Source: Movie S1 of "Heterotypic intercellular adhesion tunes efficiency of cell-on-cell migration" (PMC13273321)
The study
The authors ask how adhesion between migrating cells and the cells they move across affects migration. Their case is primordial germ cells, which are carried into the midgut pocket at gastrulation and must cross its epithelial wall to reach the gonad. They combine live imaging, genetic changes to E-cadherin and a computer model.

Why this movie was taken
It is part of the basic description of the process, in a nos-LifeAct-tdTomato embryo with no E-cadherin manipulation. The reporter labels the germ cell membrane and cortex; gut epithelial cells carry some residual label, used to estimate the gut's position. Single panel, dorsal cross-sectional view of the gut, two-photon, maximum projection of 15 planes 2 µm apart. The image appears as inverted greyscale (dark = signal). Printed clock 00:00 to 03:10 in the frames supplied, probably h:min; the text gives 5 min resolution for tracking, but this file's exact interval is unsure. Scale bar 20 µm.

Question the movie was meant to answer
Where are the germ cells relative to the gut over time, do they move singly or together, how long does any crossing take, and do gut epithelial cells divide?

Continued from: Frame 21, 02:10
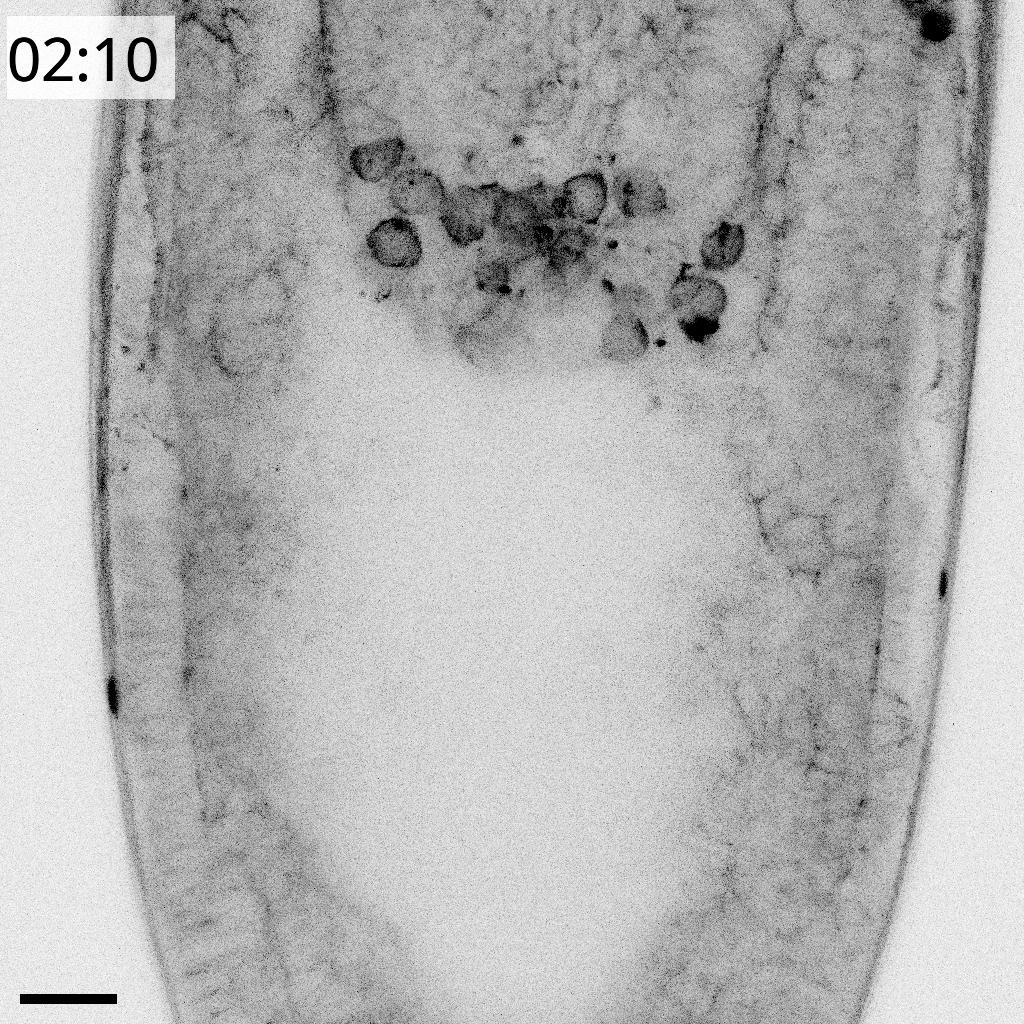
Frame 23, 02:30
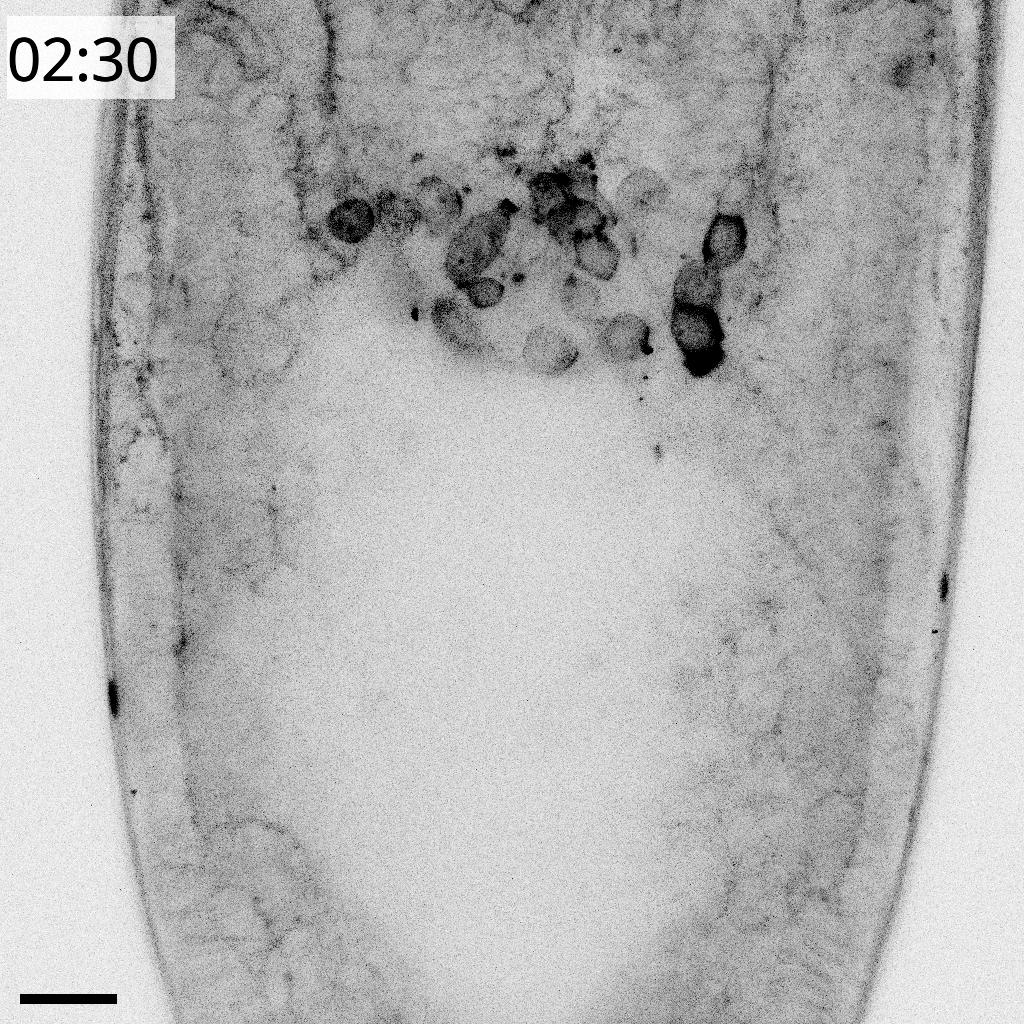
The germ cells have largely given up their shared cluster and are spreading through the gut region as individuals, although contacts still form. Their overall span grows little (about 80 to 87 µm), so the main change is opening inside the group: by 02:30 unlabelled spaces separate most cells, and only a small dense knot remains. One cell beside it is drawn out with a narrow, LifeAct-rich tip toward the knot, resembling a retracting adhesive tail, though overlapping cells could mimic this.

On the flank with the capped cell, separate cells become a touching chain of three. The upper cell extends a short process at 02:20, a paler cell appears between the two, and the cap moves about 7 µm along the flank. They may share a permissive path, or depth shifts may align them.

Cells spaced along the yolk-facing edge have dense patches pointing different ways, so no common heading is evident. Wall borders among the cells remain unclear; neither completed crossing nor gut division can be shown.

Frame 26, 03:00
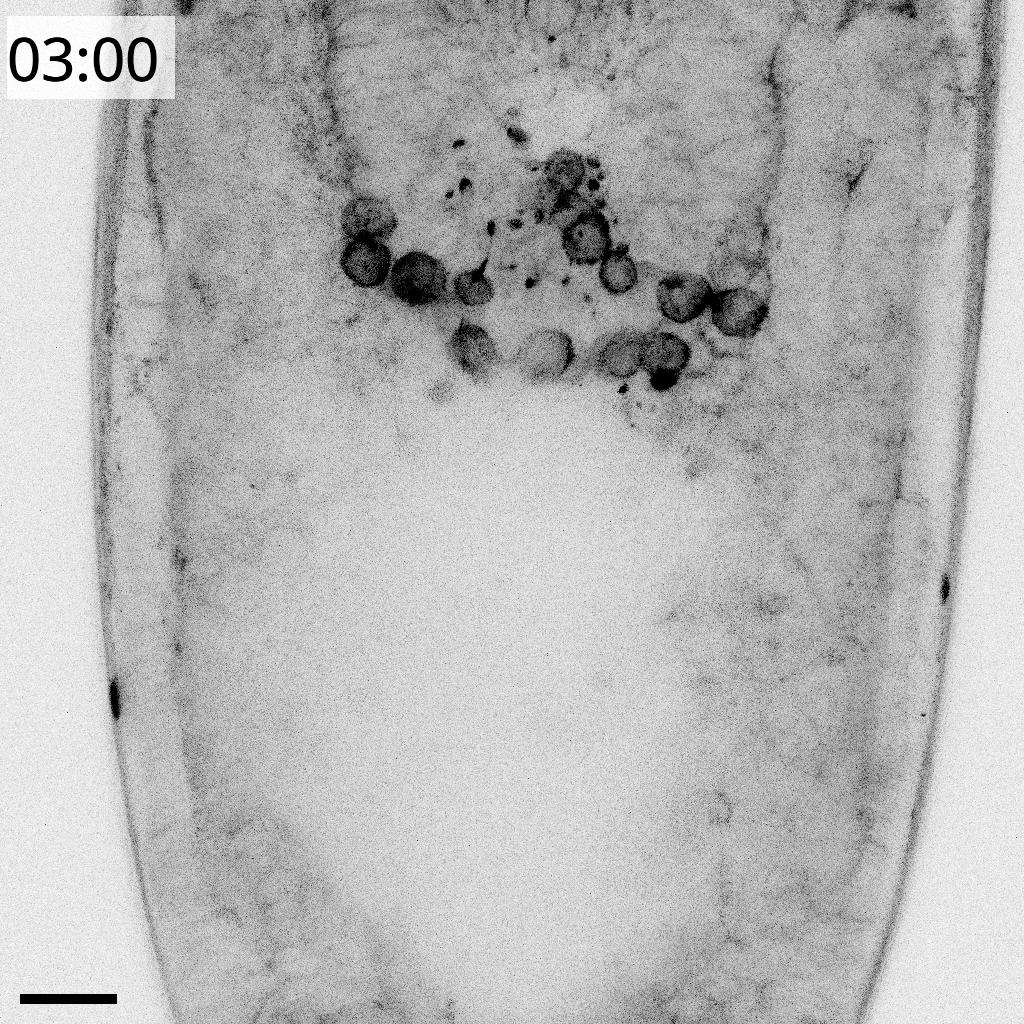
The germ cells are breaking remaining links and sorting into small groups around the gut region. The narrow tip near the knot becomes a thin, LifeAct-rich tether about 15 µm long at 02:50, strengthening the adhesive-tail reading over simple overlap. By 03:00 only a short spike and separate labelled specks remain, so it probably ruptured or partly retracted as motility overcame adhesion. The specks could be torn membrane or debris from dying cells. The tether joins at a contact between a larger and a smaller cell, leaving its owner uncertain.

The three-cell chain also splits: the capped cell detaches by 02:40 and moves about 7 µm toward the midline, where it meets another cell. Its cap shrinks but stays yolk-facing, so does not lead this movement. The upper two elongate, round up and shift yolkward, still touching. On the opposite flank cells also gather, while overall span stays near 89 µm.

The knot opens into a few round cells. Wall borders remain unclear; neither completed crossing nor gut division can be shown.

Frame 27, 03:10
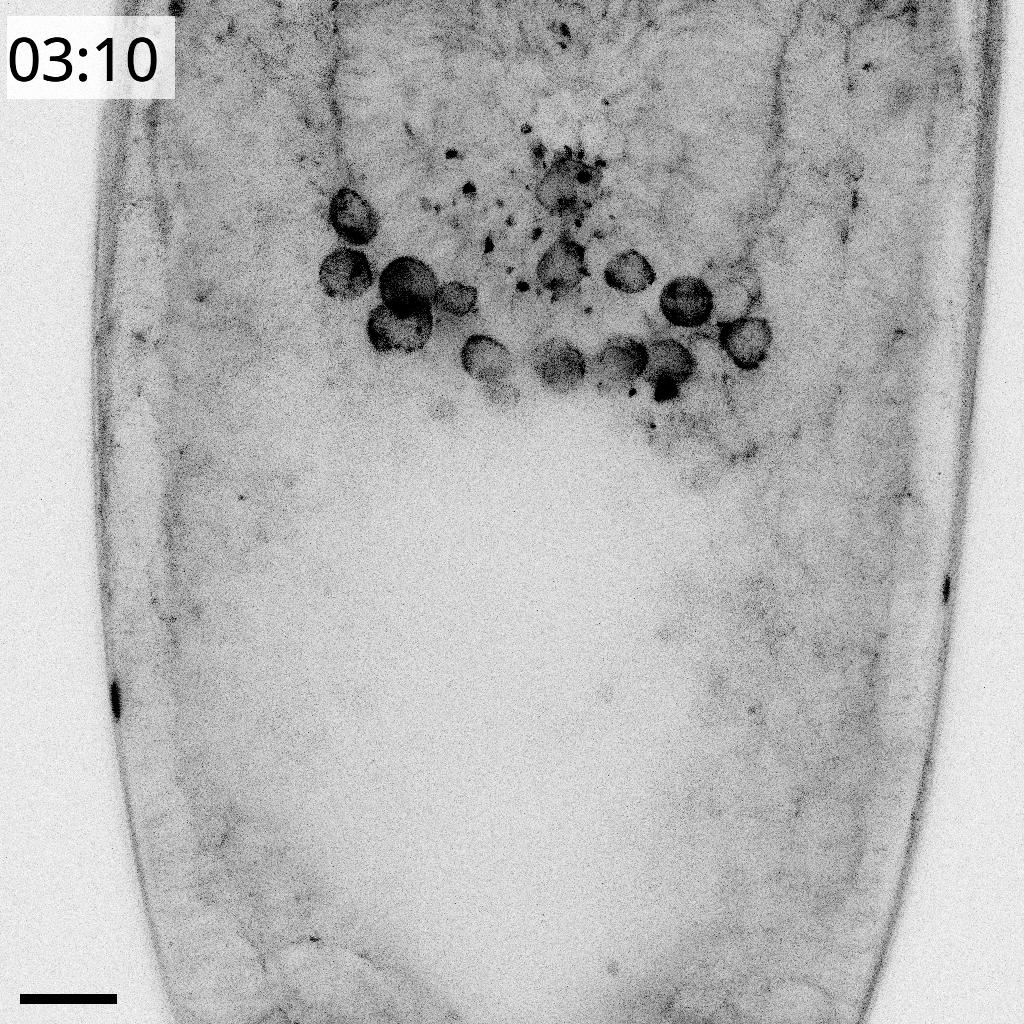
The germ cells are completing their separation from one another, so by the last frame most are individuals or loosely touching, not a migrating cluster. Contacts yield on both flanks. On the capped cell's side, the densely labelled junction between the upper two cells is gone: one partner sits about 6–7 µm farther away and keeps a dense point toward its former neighbour, as a contracted rear would after its contact breaks. On the opposite flank, a gap now divides the uppermost pair. The tether's remaining spike is lost as its small bearer rounds up, consistent with tail retraction after rupture.

Adhesion is not abolished: on the flank opposite the cap, one cell now overlaps another, probably newly in the imaged depth, and the yolk-facing row shifts together by only about 1–4 µm, perhaps tissue drift.

LifeAct-rich specks persist, slightly more numerous, around two paler, ragged midline cells. Earlier work saw contracted rear foci snap off and stay in the gut cavity [PMC7479147], and also describes midline germ cells dying [PMC8052343], so torn rears and dying cells both remain possible. Dispersal is clear, but wall borders stay unresolved, so neither crossing duration nor gut division can be established here.

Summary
Primordial germ cells are carried into the midgut pocket as an adherent cluster, and must break contact with one another, become motile and pass the gut wall. Earlier work attributes dispersal to Tre1-directed outward polarity, with contractile rears pulling contacts apart while E-cadherin stays at the surface [PMC7479147], and easier exit to loss of epithelial organisation in the midgut [PMC9281564]; neither was tested here.

At 00:00 most cells were packed in the lumen inside a columnar wall, with a few already near its basal edge. A rosette was evident by 00:05–00:10, and contacts then reshuffled without clear release until about 01:00. The wall's radial order on the side away from the yolk declined gradually from about 00:20, became mesh-like by 01:00 and did not return. Cells left piecemeal from both flanks between 01:05 and 01:40, singly or in short chains and small groups. Dispersal became general by 02:10: the cluster and its flank group, about 50 µm across at 01:40, opened into separate cells, while the span including outlying cells rose from about 70 to 80 µm, and to about 93 µm by 03:10. A remaining tether, long at 02:50, was largely gone by 03:00. By 03:10 most cells formed a loose arc near the yolk-facing edge, with two ragged cells and specks left at the midline.

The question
The movie answers this partly. Position is clear in outline: germ cells start mostly inside the lumen (00:00–00:45) and end spread toward the gut's outer margin (02:30, 03:10). Most disperse as individuals with transient contacts, not as one cohesive group; 01:05 shows the first separated cells with a short chain, and 02:30 and 03:10 the scattered state.

Crossing time is not answered. Dispersal takes about two hours from 01:00, but no single cell can be followed from lumen to outside, because wall borders fade, cells change depth and the recording changes at 01:05. Gut cell division is not answered either: rounded cells appear, but no clear daughter pairs, and weak residual label means division cannot be excluded. A companion E-cadherin movie shows a few enlarged round outlines among gut cells, consistent with mitotic rounding, so a membrane marker is needed.

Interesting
1. LifeAct-rich specks gather where the cluster was, around ragged midline cells (most clearly 02:30–03:10). Contracted rears may have snapped off and been left in the gut, as seen before [PMC7479147], or germ cells left behind may be dying. About 30% of germ cells normally die near the midline without caspases, but those were described outside the midgut [PMC8052343]. I am confident of the specks, not their origin. Death reporters that do not rely on caspases, plus a gut membrane marker to detect engulfment and position, would distinguish these.

2. Isolated germ cells lie near the basal edge while the wall still looks columnar (00:00–00:45). They may have crossed early or never entered the pocket, so a loosened wall might not be needed by every cell. A companion movie also shows faint Vasa-positive cells there, supporting their identity. Confidence is moderate on position, low on route. Photoconverting cells before gastrulation and tracking them in three dimensions with a gut marker would test this.

3. A dense patch lies near one place on the basal edge throughout. It is present at 00:00 clear of any visible cell, is touched by a germ cell from about 00:25, and later caps a round cell that moves toward the midline with the cap still facing the yolk (02:40–03:00). It may be a shed actin-rich remnant that cells adhere to, or separate structures at a favoured site; a contractile rear is also possible for the late cap. Confidence is good that dense label precedes the cell, low that it is one object, because of the 10-min gaps and projection. Faster volumetric imaging with separate membrane, myosin and E-cadherin reporters would help.

